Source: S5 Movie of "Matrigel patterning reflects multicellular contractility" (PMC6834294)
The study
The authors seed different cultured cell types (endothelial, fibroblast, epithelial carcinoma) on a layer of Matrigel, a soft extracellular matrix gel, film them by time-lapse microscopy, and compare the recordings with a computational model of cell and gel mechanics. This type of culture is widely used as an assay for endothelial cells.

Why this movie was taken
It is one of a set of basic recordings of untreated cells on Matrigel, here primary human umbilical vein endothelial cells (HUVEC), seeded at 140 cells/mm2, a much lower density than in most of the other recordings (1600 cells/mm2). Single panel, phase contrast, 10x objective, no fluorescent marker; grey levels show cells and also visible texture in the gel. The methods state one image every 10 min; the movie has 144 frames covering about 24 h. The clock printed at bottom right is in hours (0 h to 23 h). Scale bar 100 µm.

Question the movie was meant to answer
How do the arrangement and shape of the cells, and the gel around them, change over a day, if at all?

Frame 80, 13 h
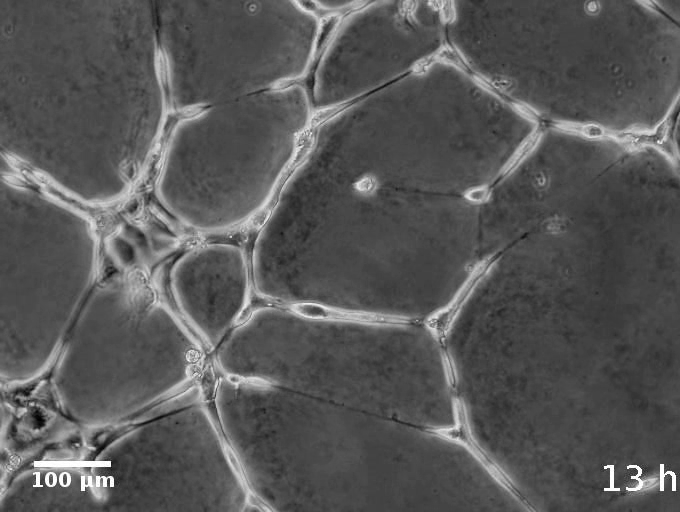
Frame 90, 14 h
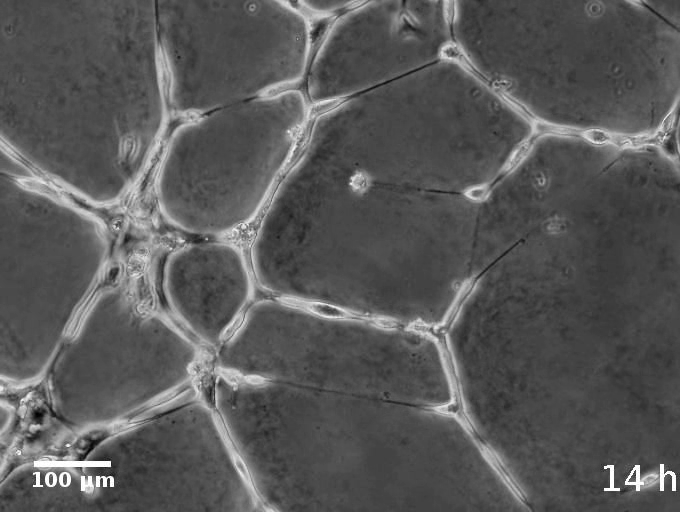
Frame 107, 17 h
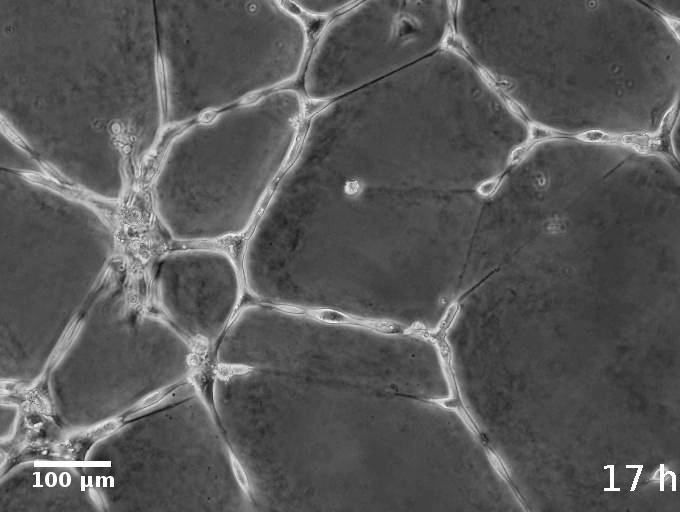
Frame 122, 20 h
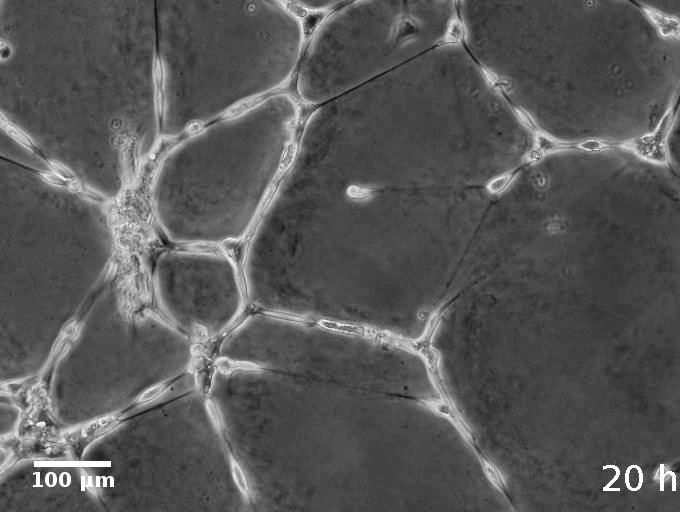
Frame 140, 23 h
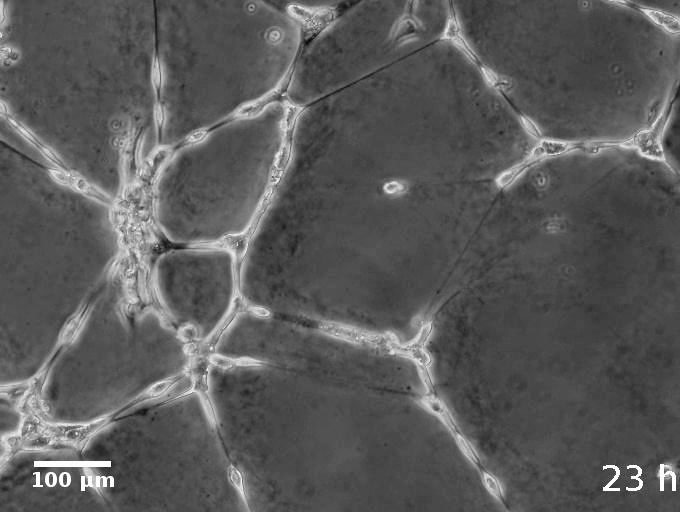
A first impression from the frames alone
An apparently cell-free straight strand spans the mesh for about 10 h. Seen: after the cell body leaves the bridge (about frames 78-82), a thin, dark, straight line joins the same two cords to the end of the movie. It stays straight although its ends move, and no obvious cell body sits on it for most of that time. The far-right process, by contrast, beaded and retracted. Inference: a line this durable may be matrix pulled into a fibre or ridge rather than a cell process. If so, some apparent network edges are gel, not cell. A very long thin process from an end cell is not excluded.

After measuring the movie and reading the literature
A thin, bodiless line between cords lasts hours
One thin straight line with no cell body on it joined two cords of blood-vessel cells for about ten hours; without labels its material is untested, but it looks more like stretched cell extensions lying on the gel than a bare gel fibre.

The decisive tests, a membrane and matrix label, lysis or cutting, do not exist for this movie, so what the strand is made of is inferred, from one strand in one HUVEC recording.

Endothelial cells on Matrigel pull themselves and the gel into cords. The first reader noticed one mesh edge that stayed for ten hours with no cell body, and suggested gel drawn into a fibre.

The line is real. From about frame 84 to 144 it is dark, about 3 um in apparent width and straight to a third of a pixel in 12 of 12 measured frames, while its span grows from about 108 to 180 um; empty lines beside it give 1-3% contrast against its 39-60%, and drift is at most 0.3 px. A cell caps each end, and a cell wedge covers the left part until about frame 116.

The gel reading is not supported, though not refuted. On the same bridge, processes of visible cells match the line's width and contrast in 2 of 3 frames; the third measurement failed to match. After an apparent division at frame 42, a pale, wider, double-edged link was left between two bodies (4 of 4 frames), and between frames 64 and 67 dark segments advanced along it from both ends. This favours cell processes, possibly over a pale residue, at about 65%.

Several measurements weaken it. The line fades gradually to about 0.35, and another strand went from 0.41 to 0.15-0.18, so darkness may reflect thickness rather than material. The pale trace beyond a retracting process is visible, but its contrast is within that of the worst empty lines.

The line swept 17-26 um sideways. Gel on its trailing side followed (18 tracks within 22 px), gel 45-60 px away did not (4 tracks), and the few tracks on the other side did not follow. A process or a fibre stuck to gel could both do this.

In A431 cells (1 of 4 other movies, one strand followed), a bodiless strand lengthens, then vanishes between two frames as its cellular stub recoils; whether a faint trace remains could not be measured.

The source paper says that cells and gel co-move and narrow clusters break and retract, without identifying bodiless edges in the text read. PMC6327038 shows lasting gel recruitment on Matrigel and late cell extensions on synthetic fibres. What remains is one example of a pale link overrun by processes, worth a double label and lysis.

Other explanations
(a) Pure matrix fibre or ridge (first reader), about 15%. For: 10 h without a body, straight, trailing-side gel co-moves. Against: contrast resembles processes, dark segments advance from cells, fading mostly from one side; not refuted, because no label or lysis. (b) Composite, cell processes over a persistent pale gel or residue strand: about 40%, overlapping with the main explanation. For: pale link before frame 64, late paling. Against: no frame after 80 shows the double-edged link alone. (c) Nanotube or leftover of the division bridge: possible for the pale link at 50-63, since the two separating bodies are at its ends at first; about 10% for the late line; width is too near resolution to decide. (d) Optical, stage or codec artefact: <2% for the dark line, given <=0.3 px drift and empty controls.

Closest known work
Nearest opened: PMC6327038: endothelial cells on Matrigel recruit gel into dense regions beneath the network, with limited recovery after lysis; on synthetic DexMA fibres, aligned fibres span neighbouring cells up to 300 um and new cell extensions connect cells through 24 h. Same: cell-driven matrix recruitment, long links, late extensions. Differs: the Matrigel condensation lies beneath cells, the spanning fibres are in a synthetic matrix, and no body-free Matrigel strand is followed in the passages read. What is left as new: one time-resolved example on Matrigel of a bodiless pale link overrun by dark processes, then a bodiless dark line for 10 h. PMC6834294 (source, opened): co-movement, break and retraction of narrow clusters; no strand identity. Not opened, listings only: PMC6173884 (nanotube-like processes between brain vascular cells) and PMC7552779 (fibronectin tracks used as conduits by corneal fibroblasts). Older work on matrix lines in Matrigel is recalled from memory and was not found.

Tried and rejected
Kymograph along the strand to separate stretch from flow: no trackable mark. Gel tracking: upper side 3 tracks at 35 px (+2.1 px, against the sweep) and 1 at 28 px (-1.8), so no symmetric drag; trailing side not monotonic (28 px, n=2: -6.4; 35 px, n=1: -14.3); nearest windows may include the strand's halo, though larger patches about 22-25 px away gave -11 to -12 px. Dark/pale contrast as a test of identity: weakened by frame 32, by gradual fading and by empty controls up to 0.18. Vertical strand profile: unstable residuals. A431 after its break: depth 0.12 at frame 121, 0.08-0.10 at 122-129, empty controls 0.06-0.08, intact values unstable (0.12-0.33), so a faint trace is not excluded; the disappearance rests on the images. Blebbistatin and Y27632 panels too coarse to score.

